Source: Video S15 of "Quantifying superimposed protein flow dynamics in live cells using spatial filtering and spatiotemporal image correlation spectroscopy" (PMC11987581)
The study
The authors apply spatial image filters before spatiotemporal image correlation spectroscopy (STICS), which computes local flow vectors from fluorescence fluctuations, in simulations and living cells.

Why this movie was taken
It is the podosome test case. A human monocyte-derived dendritic cell transiently expresses LifeAct-GFP, marking F-actin; podosomes are actin-rich adhesion structures at its lower surface. Single panel: confocal image in grey (intensity bar 0-300 AU) with STICS arrows inside an outlined region. Arrows give local direction and magnitude (reference 0.3 µm/min); their colour, probably speed, has no key. Images were taken every 15 s; each movie frame uses a five-image window (F), advanced by one image. The printed time runs from 0m30s to 24m15s. Scale bar 10 µm.

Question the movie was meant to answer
What are the direction, magnitude and spatial arrangement of the calculated flow across the podosome region, and do they change over time?

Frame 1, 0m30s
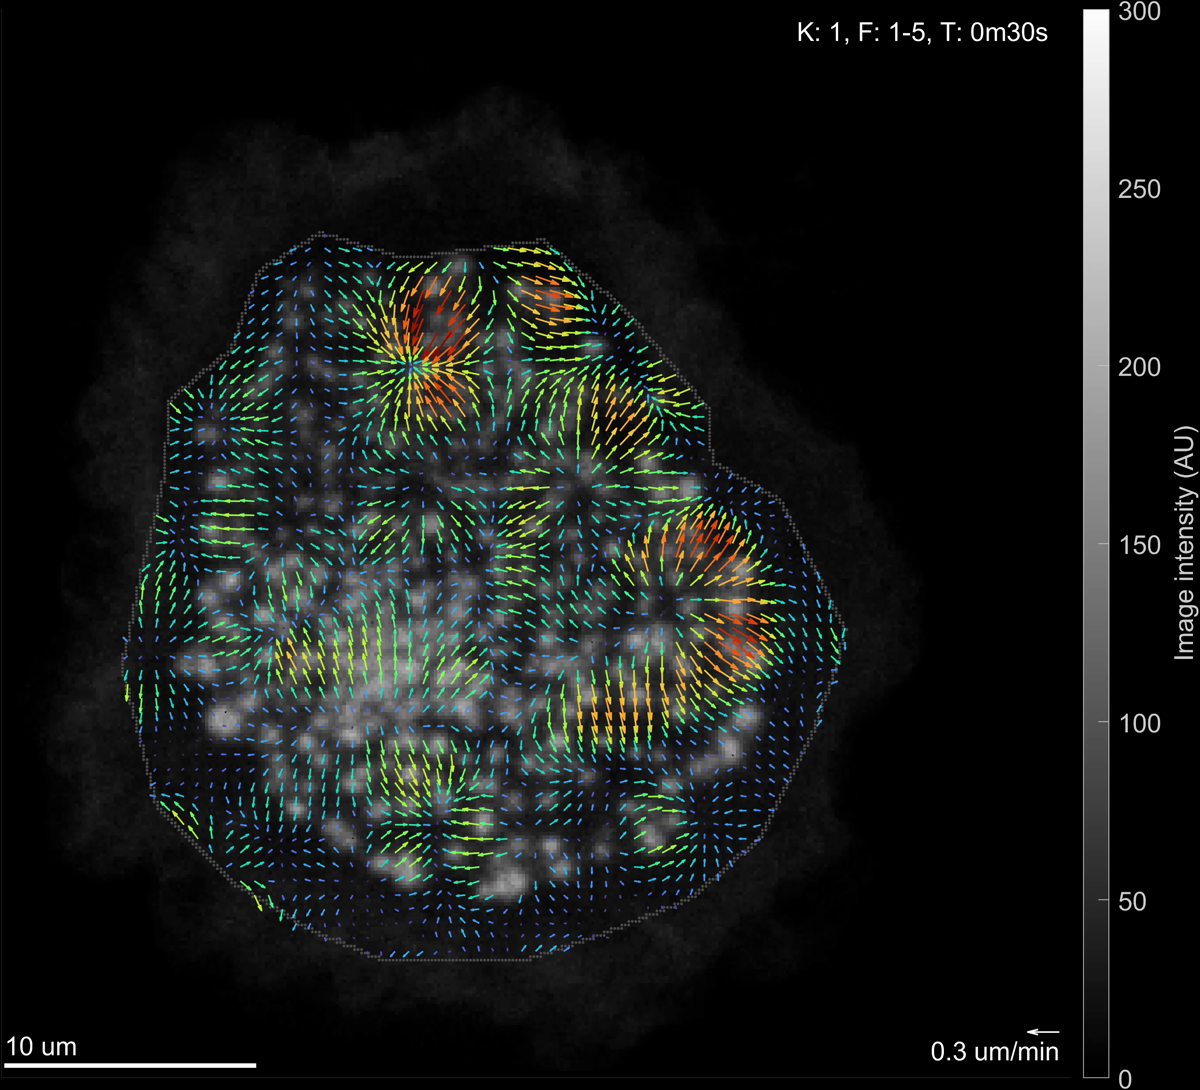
This dendritic cell is gripping its substrate with podosomes. Each has a core of branched, Arp2/3-nucleated actin, known from other work to be ringed by integrins and adaptor proteins and linked to neighbouring cores by contractile actomyosin cables. Cores continually polymerise, push on the substrate and turn over within minutes, and in other dendritic cells their actin rises and falls in waves that spread between neighbours (PMC5062568, PMC10202956). LifeAct-GFP reports the F-actin, and STICS asks whether that actin moves coherently across the cluster, and whether the pattern lasts.

At the start the cell holds many podosomes, seen as bright dots, most densely in the central and rear-most part of the outlined region as drawn, where diffuse F-actin fills the gaps between cores. The dim actin sheet around the cell edge is largely free of them. The actin has no single cell-wide direction. It is divided into patches a few micrometres across: vectors converge on one point in the more dimly populated end, spread outward in the lateral lobe, and part on either side of the dense actin cloud. The fastest patches reach roughly the 0.3 µm/min reference, and many areas are far slower. The flow was computed on images blurred over about 2 µm, so each vector reports a neighbourhood of podosomes rather than one core. Core displacement, or neighbouring actin assembling and disassembling in sequence, could each produce such vectors; one window cannot separate them.

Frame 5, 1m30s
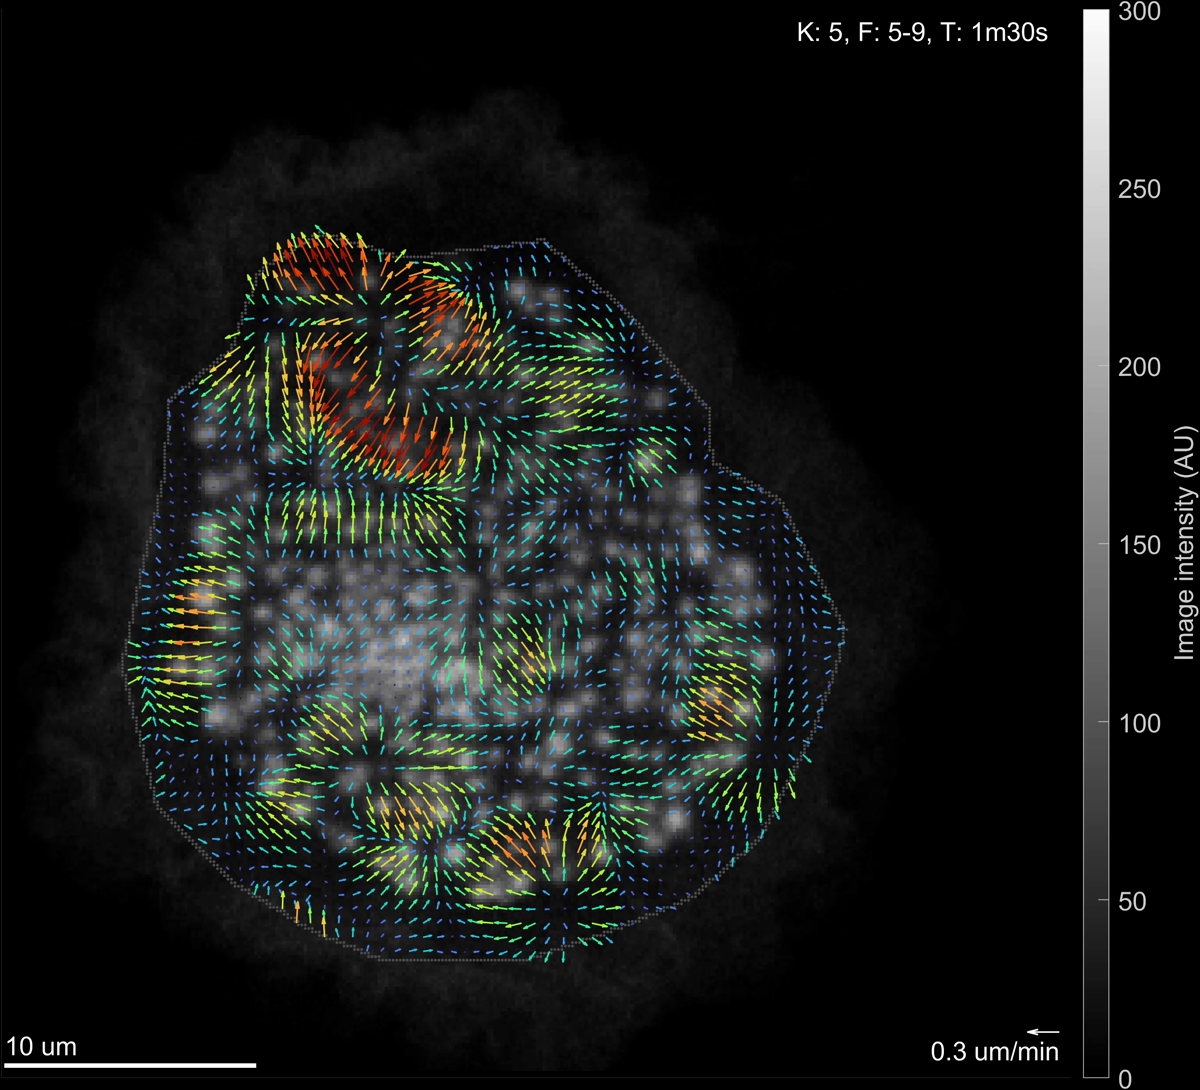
The cell's actin flow pattern has been rebuilt within a minute while many podosomes stayed in place. In the sparse end, the convergence has gone; from about 1m15s fast vectors instead diverge, some toward the cell edge and others in an arc toward the dense cluster, where they meet weaker, opposing flow. F-actin at this source has fallen by roughly a third, so podosomes there are probably being disassembled together. The outward flow in the lateral lobe faded by 1m00s, and the actin cloud's flow toward the sparse end has since weakened, though the cloud remains. These two windows share only one image, so the turnover is not an overlap artefact.

Even at about 0.3 µm/min, a core would travel only about 0.3 µm in this time. The cloud's brightest part has shifted further, by about 0.5 µm toward the sparse end, so core and inter-core actin are probably brightening and dimming in sequence, more than podosomes are migrating. Local polymerisation and actomyosin pulling could both contribute. The fastest vectors lie where cores are dim, so their exact speed is uncertain, but the actin loss beneath them is real.

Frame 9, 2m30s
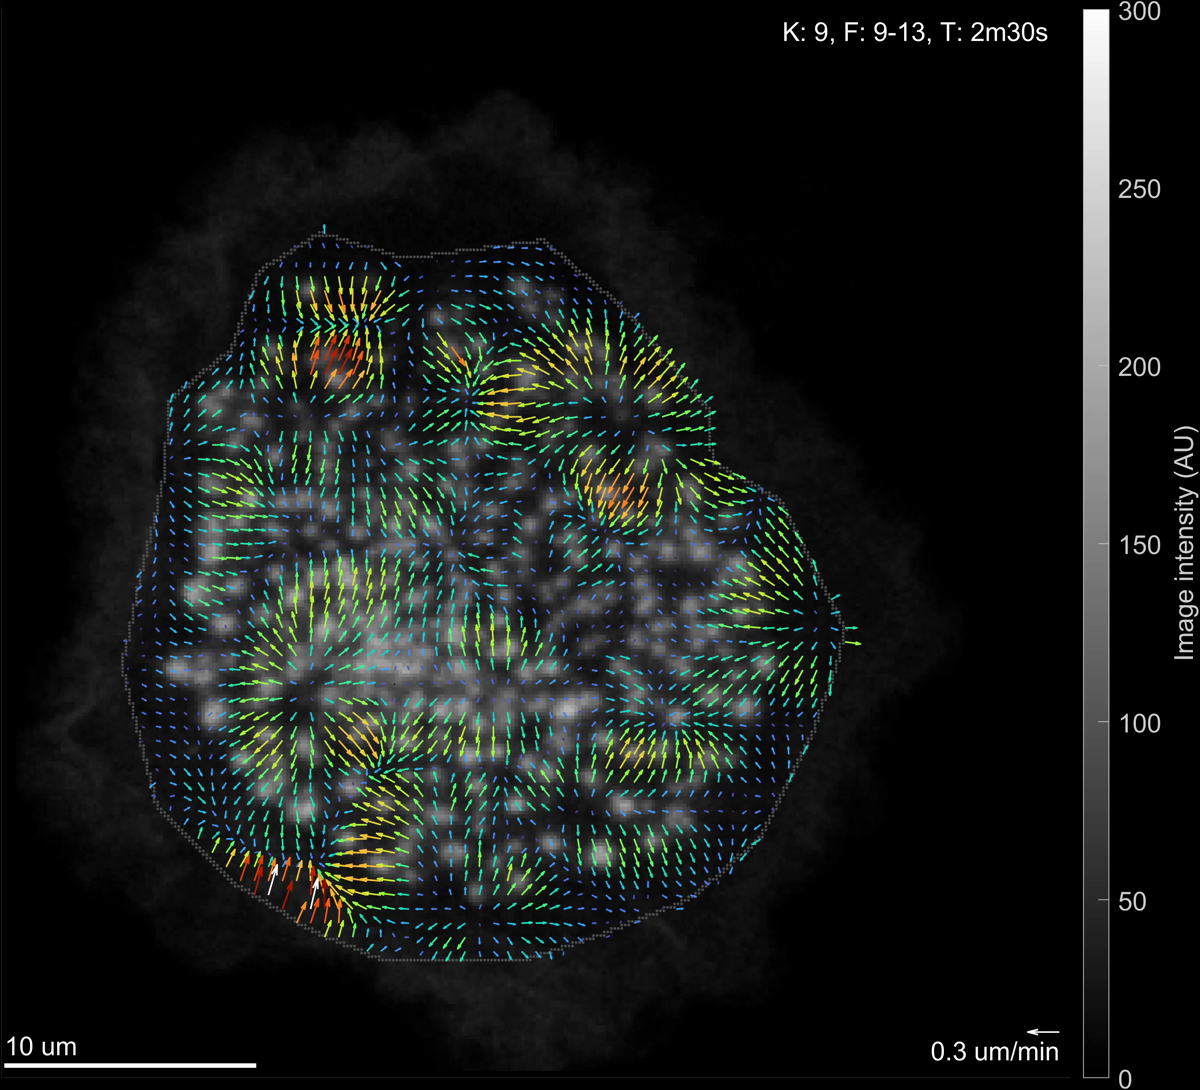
The dendritic cell's actin is still being rearranged locally, with no steady drift emerging across the podosome cluster. In the sparse end, the fast diverging flow lasted until about 1m45s, faded by 2m00s, and has now given way to flow converging near a few dim cores. This return to convergence would suit cores that strengthen and weaken in turn, though it does not establish an oscillation.

The dense actin cloud is less compact. It has thinned by about a tenth on the side away from the lateral lobe, where vectors now radiate outward, and its brighter F-actin extends toward that lobe, so its earlier shift toward the sparse end did not continue. Disassembly in the thinned area alongside assembly around it could produce that divergence without podosomes migrating.

The clearest loss is at the rear margin, where F-actin has fallen by about a third since 1m30s as vectors spread from it. The rear flank beside it has brightened by about a quarter. The inward flow from that stretch of margin, present since 1m45s at close to the reference speed, fits podosome assembly next to this loss, though actomyosin pulling is possible.

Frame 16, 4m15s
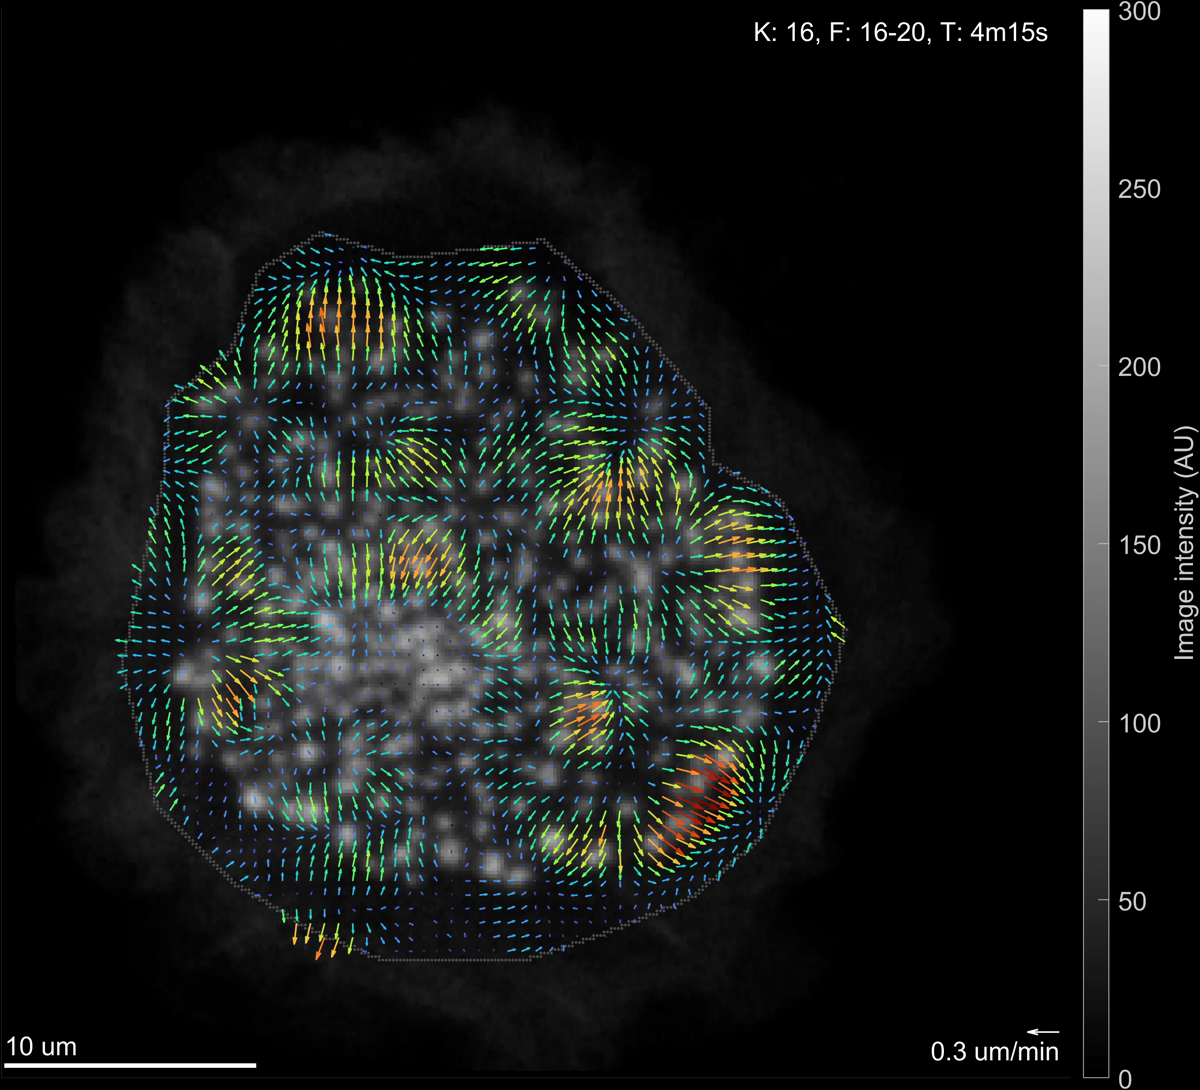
The dendritic cell's actin keeps reorganising locally, while podosomes still fill most of the cluster. The F-actin thinning beside the cloud was brief: it was deepest at about 3m00s and had largely refilled by 3m30s, while the cloud stayed broad toward the sparse end. The cloud's edge on that side then dimmed by about a tenth from 3m45s, leaving it compact and bright. Because many cores remain during this spread and retreat, actin was probably assembled and lost in turn, although contractile pulling could contribute.

Vectors inside the cloud are now near zero, with faster flow in patches around it. Its actin need not be static; turnover without a shared direction would also give little net flow.

Fast divergence in the sparse end peaked around 2m45s to 3m00s, took about a third of the F-actin there and was gone by 3m30s. The inward rear-margin flow also faded by 3m00s and reversed outward by 3m30s, so it was not a lasting contractile pull. On the flank, vectors spread outward from a spot that lost about a fifth of its F-actin, strongest at 3m45s and similarly brief. In both places, flow from a source came with actin loss there, which favours local disassembly.

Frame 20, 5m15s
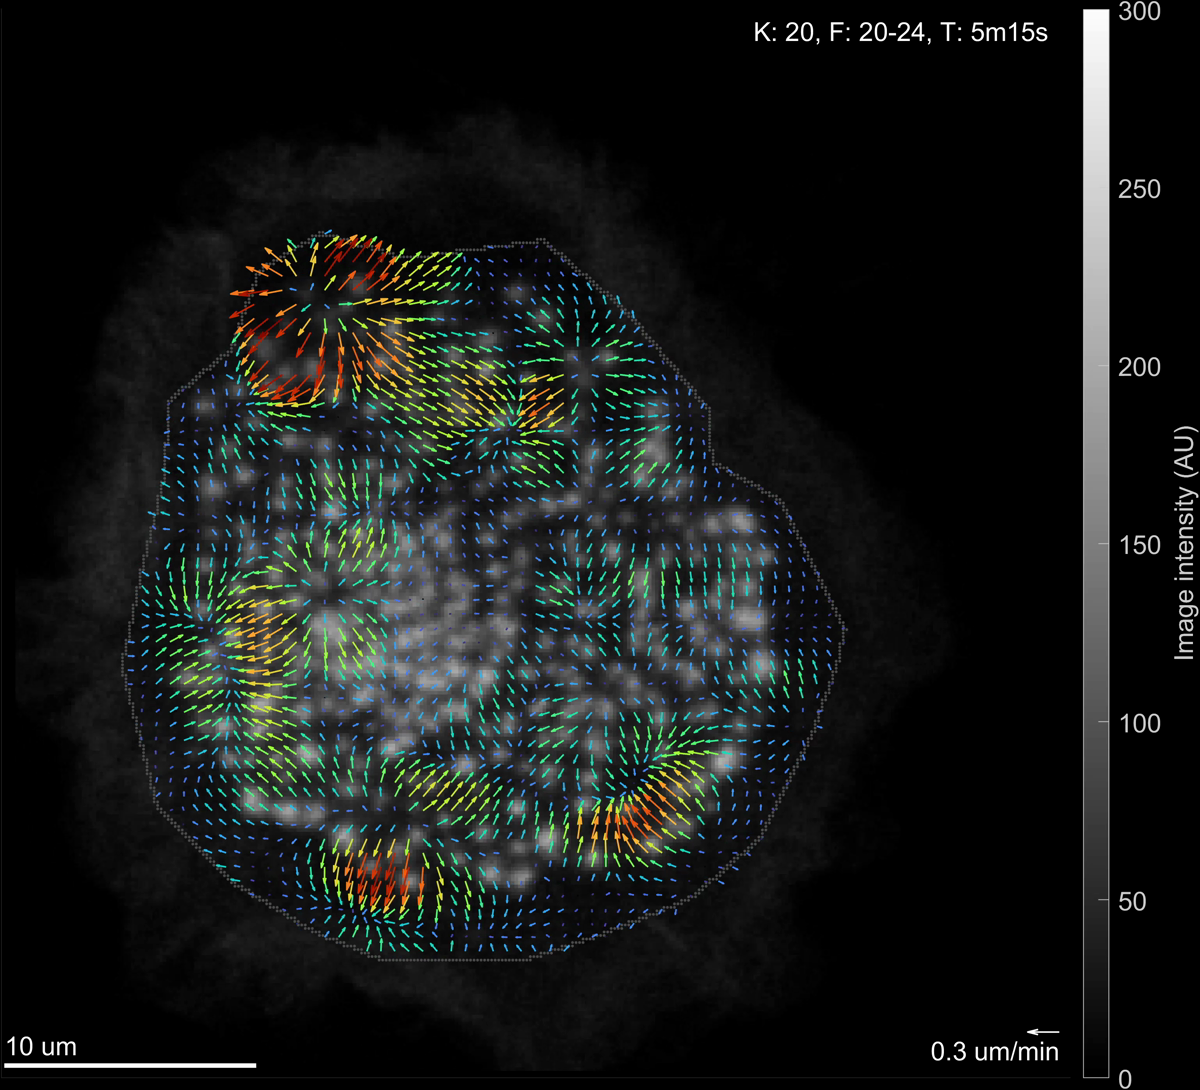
The dendritic cell is assembling podosome actin along its flank. Fast inward flow from the margin at 4m30s to 4m45s met actin flow from the cloud along a common line, and F-actin on that line has since risen by about a quarter, as expected if cores there strengthened in place. The marginal flow has weakened, leaving the cloud-side flow dominant, strongest toward the cell margin. Relaxation of contractile links between cores could add to it, which LifeAct-GFP cannot show directly.

The dense cloud's middle still shows little net flow. Its edge toward the sparse end went on dimming until about 4m45s and is only beginning to recover, as the central cluster resolves into many separate cores.

The sparse end has resumed fast divergence, starting around 5m00s and strong by 5m15s, with some vectors converging on dim cores closer to the cluster. This is its third such episode, at uneven intervals, which suits recurrent local actin turnover better than steady transport. F-actin at its source has already fallen by about a quarter, so podosomes are probably being lost there, although its position in dim actin leaves the exact speed uncertain.

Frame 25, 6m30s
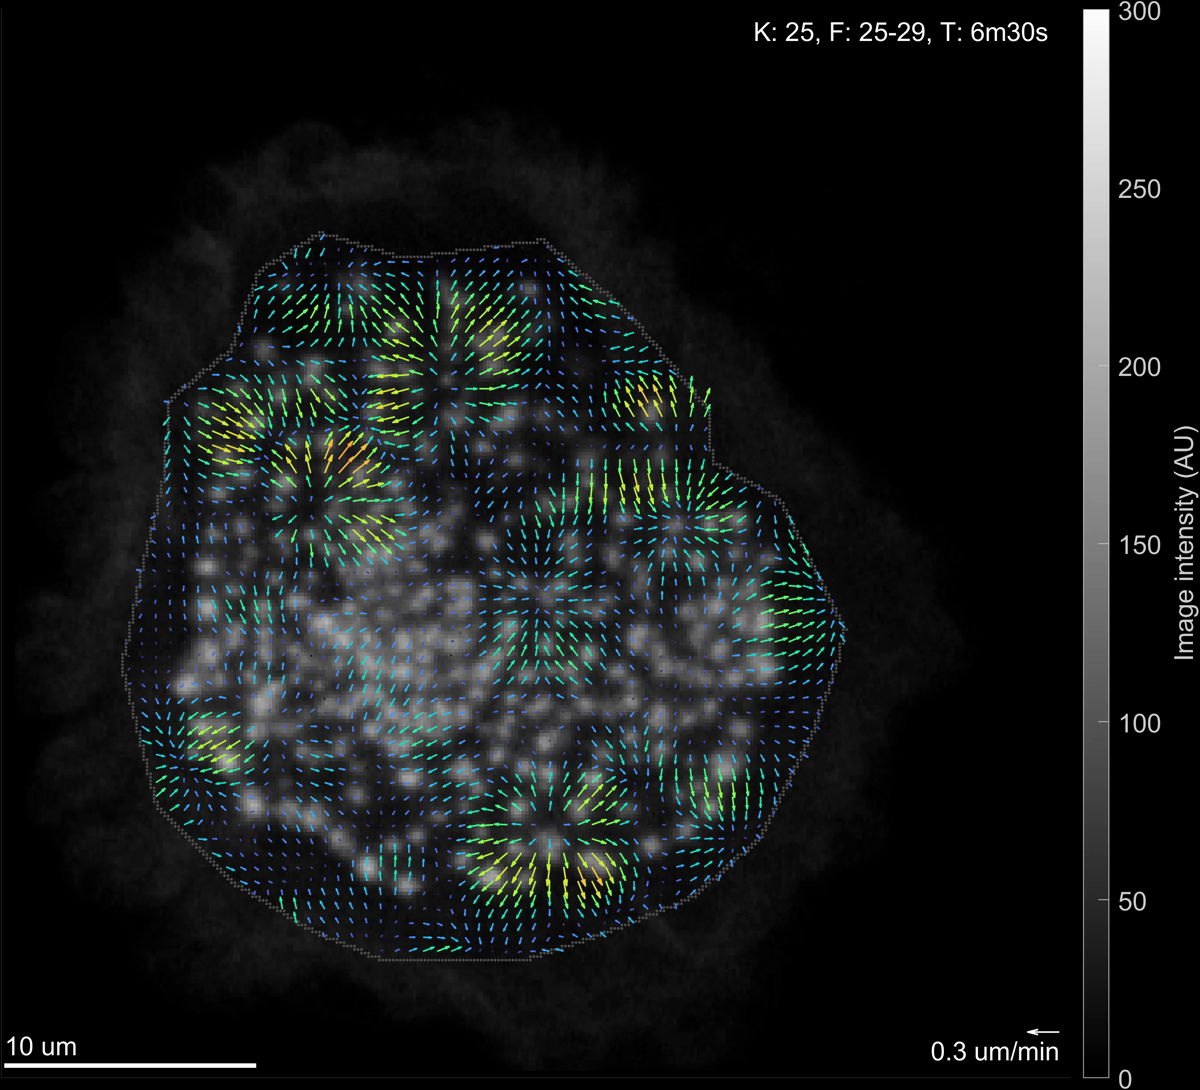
The dendritic cell has extended its bright podosome actin toward the flank, and the cluster interior has now begun to reorganise. Outward flow along that flank lengthened and quickened from about 5m30s to 6m00s, then largely faded by 6m30s, leaving bright cores closer to the margin. The brightening reaches roughly 2 to 3 µm, too far for transport at the calculated speed, so cores there probably strengthened or assembled anew.

The strongest loss was at the margin between the sparse end and the lateral lobe, where vectors spread from a source around 5m30s to 6m00s as F-actin fell by more than half. Between the cloud and the sparse end, F-actin also fell by more than a third around a spot that held cores at 5m15s, and vectors have radiated from it since 6m00s. Both fit local podosome loss beside surviving or growing neighbours, although released contractile links could contribute.

The sparse end's fast episode ended by about 6m00s; a slower divergence now centres elsewhere. Another has appeared among rear cores, while the cloud's middle still has little net flow.

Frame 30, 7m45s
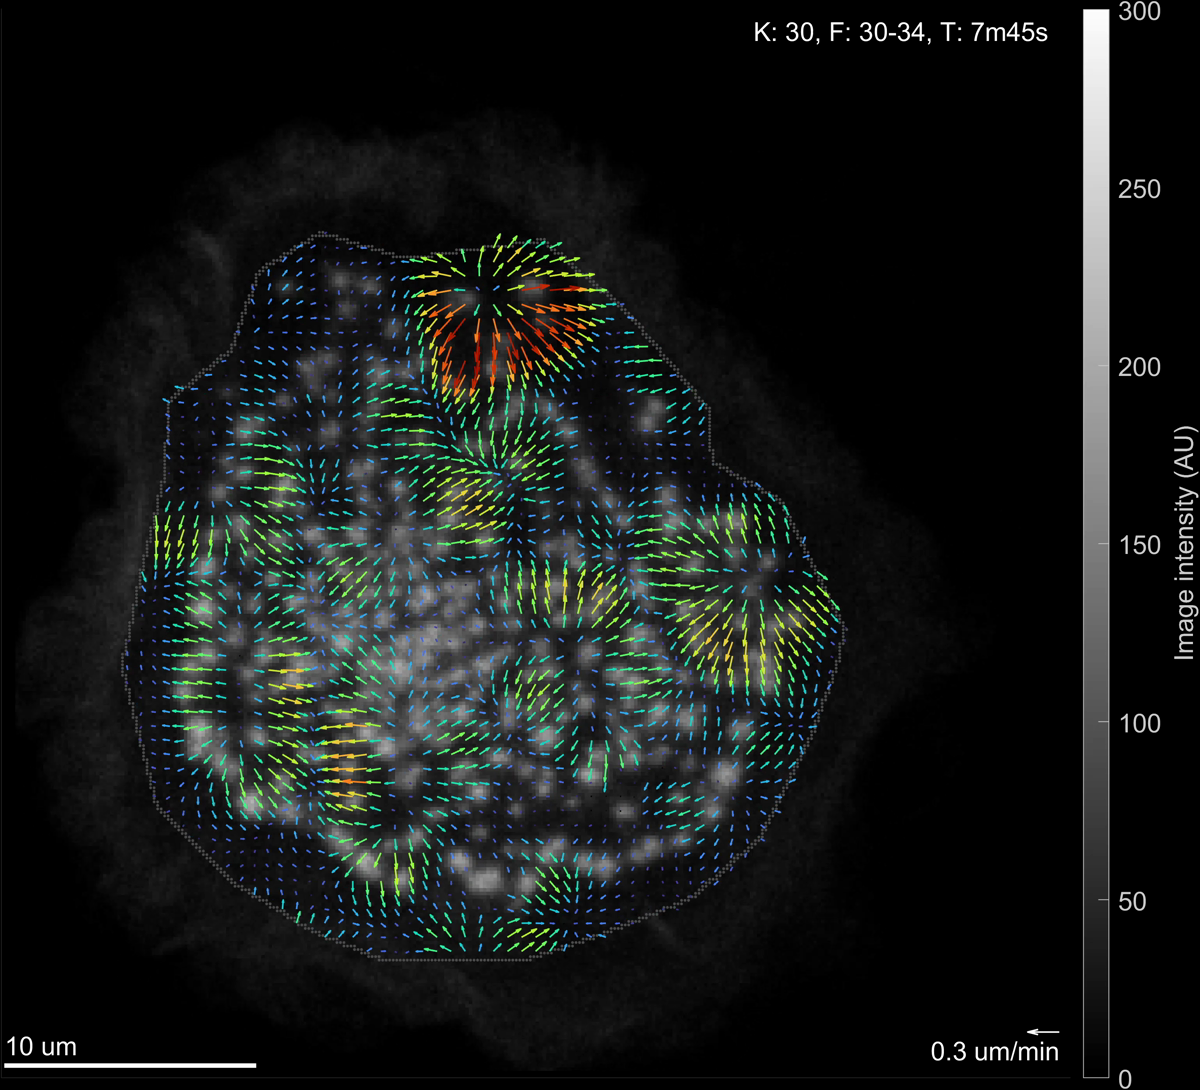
The dendritic cell is thinning F-actin from several parts of its podosome cluster while keeping or rebuilding it at the rear border. In the lateral lobe, outward vectors developed by about 7m00s as F-actin fell by some 40%; beside the flank they appeared from 7m15s with a loss of about a quarter. The gap between the cloud and the sparse end also deepened until about 7m15s and has only begun to refill. The dense cloud itself dimmed by about a tenth, lowest near 7m15s, with its cores still crowded. Synchronised local disassembly is the likeliest cause, though released contractile links could contribute.

At the rear, fast flow from 6m45s to 7m15s then faded, leaving bright cores in an arc near the margin, about a third brighter, around a sparser interior. Their brightness argues against photobleaching as the cause of the losses.

The sparse end began a fourth fast divergence around 7m15s, now at about the reference speed, but in dim, core-poor actin that has hardly changed in brightness, so it may not report real loss. Nearer the cloud, actin flow has converged on a spot since about 7m00s, so neighbouring patches still behave independently.

